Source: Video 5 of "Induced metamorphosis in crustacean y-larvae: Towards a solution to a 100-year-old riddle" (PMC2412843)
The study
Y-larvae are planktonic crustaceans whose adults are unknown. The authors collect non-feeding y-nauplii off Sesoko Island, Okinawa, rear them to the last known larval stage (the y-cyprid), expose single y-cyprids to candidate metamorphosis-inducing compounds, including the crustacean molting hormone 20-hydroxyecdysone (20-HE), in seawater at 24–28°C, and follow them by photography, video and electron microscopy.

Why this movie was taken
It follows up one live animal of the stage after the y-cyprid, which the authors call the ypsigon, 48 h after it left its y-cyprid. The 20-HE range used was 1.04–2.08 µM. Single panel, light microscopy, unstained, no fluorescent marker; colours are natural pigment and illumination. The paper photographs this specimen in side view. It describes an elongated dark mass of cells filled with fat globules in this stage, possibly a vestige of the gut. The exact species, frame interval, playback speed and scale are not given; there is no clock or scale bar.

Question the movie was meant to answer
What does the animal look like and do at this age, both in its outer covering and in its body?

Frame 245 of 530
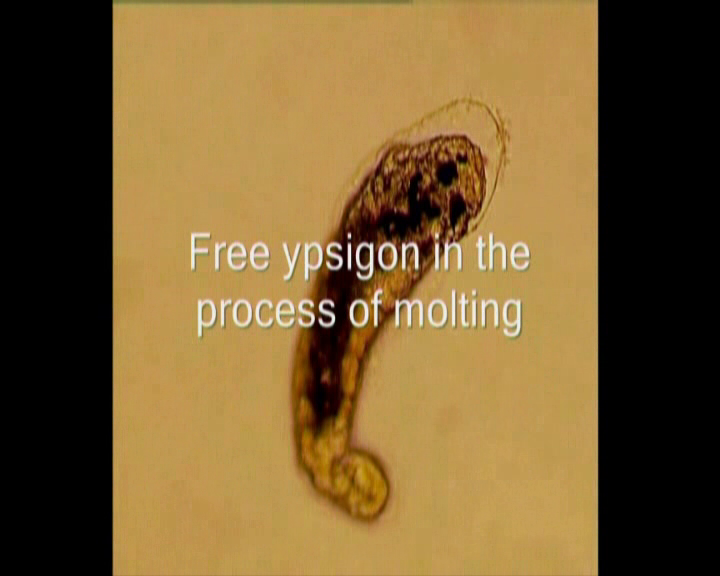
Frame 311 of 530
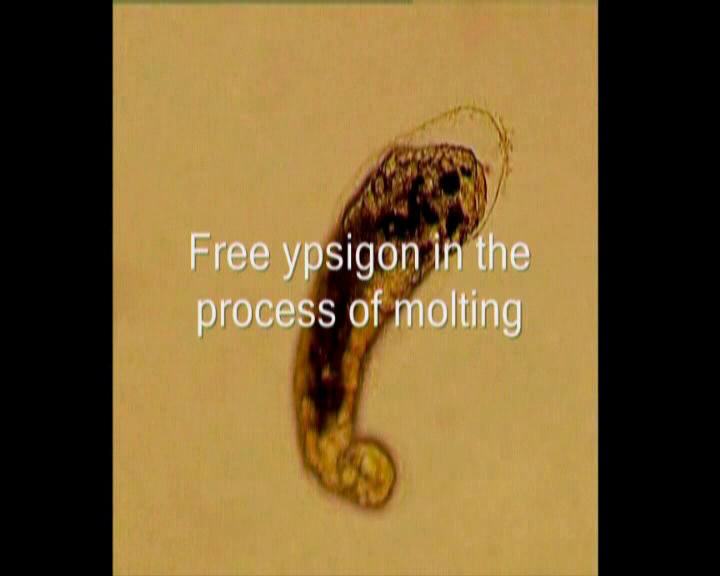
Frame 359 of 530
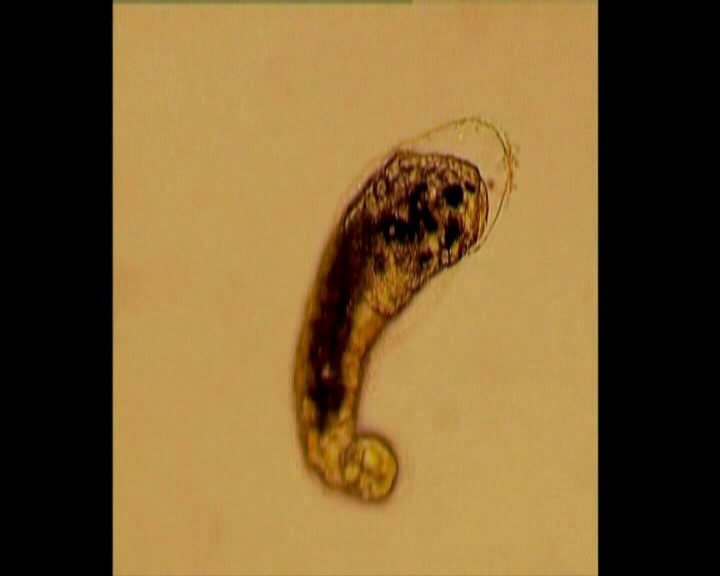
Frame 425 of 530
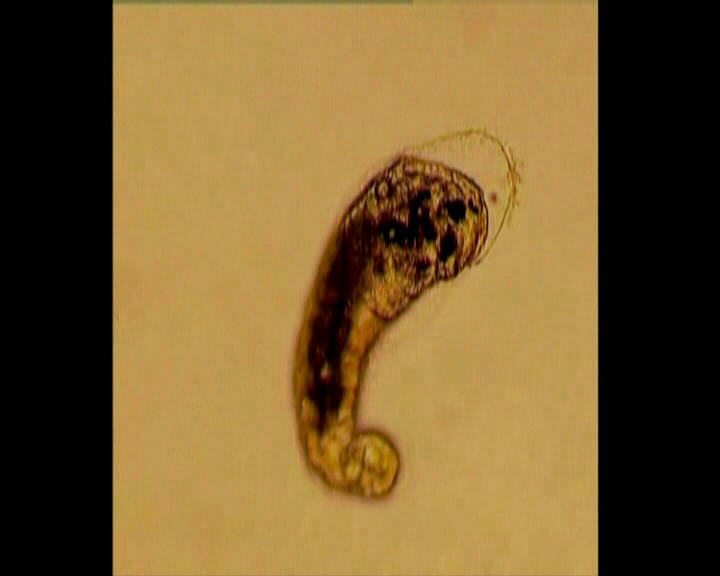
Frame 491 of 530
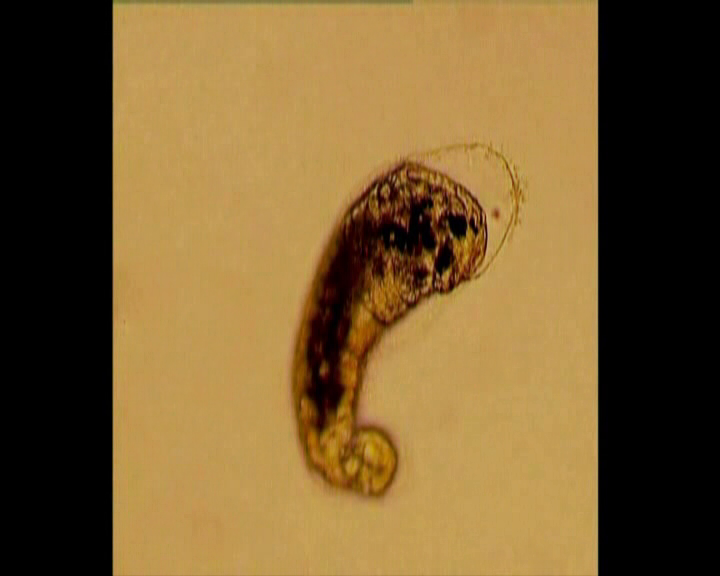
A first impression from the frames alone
The front of the body withdraws inside a cuticle that follows only partly, keeps its rounded form and does not split. Seen: the front margin and foremost pigment clumps move back farther than the hood, so the empty space ahead of the body grows while the hood stays smooth and convex. Established: after apolysis, arthropods can move within an old cuticle before ecdysis. Inference: fluid must enter or be redistributed into the gap as the body retracts, because otherwise a thin membrane would crumple. The contraction may therefore be pumping fluid forward between the two surfaces and loosening the cuticle. Rolling could mimic part of the widening.

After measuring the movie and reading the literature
Molting larva bends and shortens inside loose skin
In one movement of one molting y-larva juvenile, the head shortens and bends inside its old skin so that the empty space in front widens while the old skin stays smooth; where the fluid filling that space comes from cannot be told.

What decides the first reader's idea cannot be tested here: there is no three-dimensional gap volume, no tracer, and only one stroke of one animal. The two-dimensional substitute, side gaps, came out mixed. So the event is real, but its fluid mechanism is undetermined.

The animal is a limbless juvenile caught while molting, its old cuticle already standing off the head at the first frame. Between frames 249 and 529 the body front falls back about 40 px along the head axis and the hood about 27 px. Their separation grows from 35 to 48 px and the projected front gap area by 46%. The hood remains convex, keeps its length within about 4%, and shows no split at the front. Frames 105-225 change little and focus is stable in the window, so this is not noise.

Two details are wrong. Only 1 of 3 pigment clumps outruns the hood (66 px, against 55-58 px for hood debris); instead the body margin closes on the clumps, as in a shortening head. And this is not a straight withdrawal: head pigment turns 37 degrees, the hood 14-17. The head bends inside a hood that is dragged part of the way, and broadens (frames 337-529 only).

Where does the fluid come from? If it only moved within a closed bag, gaps elsewhere should shrink. On the dorsal side 5 of 9 usable lines narrow, 3 widen and 1 is flat; the widening fits include jumps to a second line. Ventrally 3 of 8 narrow, 4 widen and 1 is flat. The dorsal loss is much smaller in projection than the front gain, and total traced gap area rises about 43%. Redistribution above, below or at the tail remains possible; so does water entry. Some rolling is likely too, though constant debris spacing on the hood argues against it as sole cause. Pumping that loosens the cuticle is not shown.

The source paper's legend for this movie points to the wide empty space and the vigorous movements, and Figure 2D shows the same smooth hood. All its other figures show non-molting animals. Barnacles have been filmed contracting and rotating inside a separating old cuticle before shedding it. None of 3 other ypsigon movies has a loose hood, so repetition cannot be tested.

Verdict: an ordinary molt-related movement of known kind, measured once. Filming siblings over several strokes with beads outside and optical sections would decide the fluid question.

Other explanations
1. Seawater enters from outside through a permeable or already open cuticle. For: projected gap area rises without a clear matching loss at the sides. Against: no opening or inflow seen; projection is not volume. About 30% as an important contribution; compatible with the contraction.
2. Rolling or viewing angle alone. For: head landmarks rotate and shift relative to one another. Against: hood debris spacing is constant at 46-47 px, and the hood outline stays smooth and sharp. About 10% as sole cause; some roll is likely and would affect the area figures.
3. Focus or tracing artefact. Against: visible by eye, steady across stable focus. About 2% for the front gap; much higher for the faint side gaps.
4. Progressive molt detachment. For: Figure 2C to 2D shows a gap appearing over 4 h. Against: hood already loose at frame 1, no new detachment seen; the movie ends before relaxation. About 5% as main cause.
5. Stress, osmotic or degenerative shrinkage. For: one hormone-treated animal, possibly slide-mounted, that does not re-extend. Against: silhouette nearly steady over 337-529. Not excluded, about 5-10%.

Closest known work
PMC2412843 (source, opened): same animal, same gap and vigorous movement, static description. PMC3364257 (opened) is the nearest other paper: in Balanus amphitrite, video shows the epidermis separating from the old carapace anteriorly and posteriorly, less laterally; the separation grows while the body contracts and the thorax rotates inside, and movements later shed the cuticle. It differs in being a cemented cyprid in a carapace. What is left as new here is only the measured hood lag and head bend in an ypsigon. PMC9671813 (opened, passages only): mentions the ypsigon and its exit opening, nothing on its molt in those passages. PMC4177371 (not opened, abstract excerpt): active movement around a nematode pre-hatching molt. A search for 'ypsigon' gave no results.

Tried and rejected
My first reading, that side gaps narrow generally as the front widens, rested on three hand-placed lines; with 9 dorsal and 8 ventral usable lines it is mixed and was narrowed. The dorsal half of a check was discarded because the caption contaminated its null (threshold 11.3); a check repeats it clear of the caption. NCC tracking rejected for integer rounding, replaced by optical flow checked on overlays. Skeleton body volume too noisy (about 2.0-2.5 million px3). Some ridge picks in a check are false (amplitude below 1). The last dorsal-shoulder value there has amplitude 1.1. A small spot in the gap moves 60 px, about as the hood debris does (55-58), so it may be stuck to the hood and gives no evidence of flow.

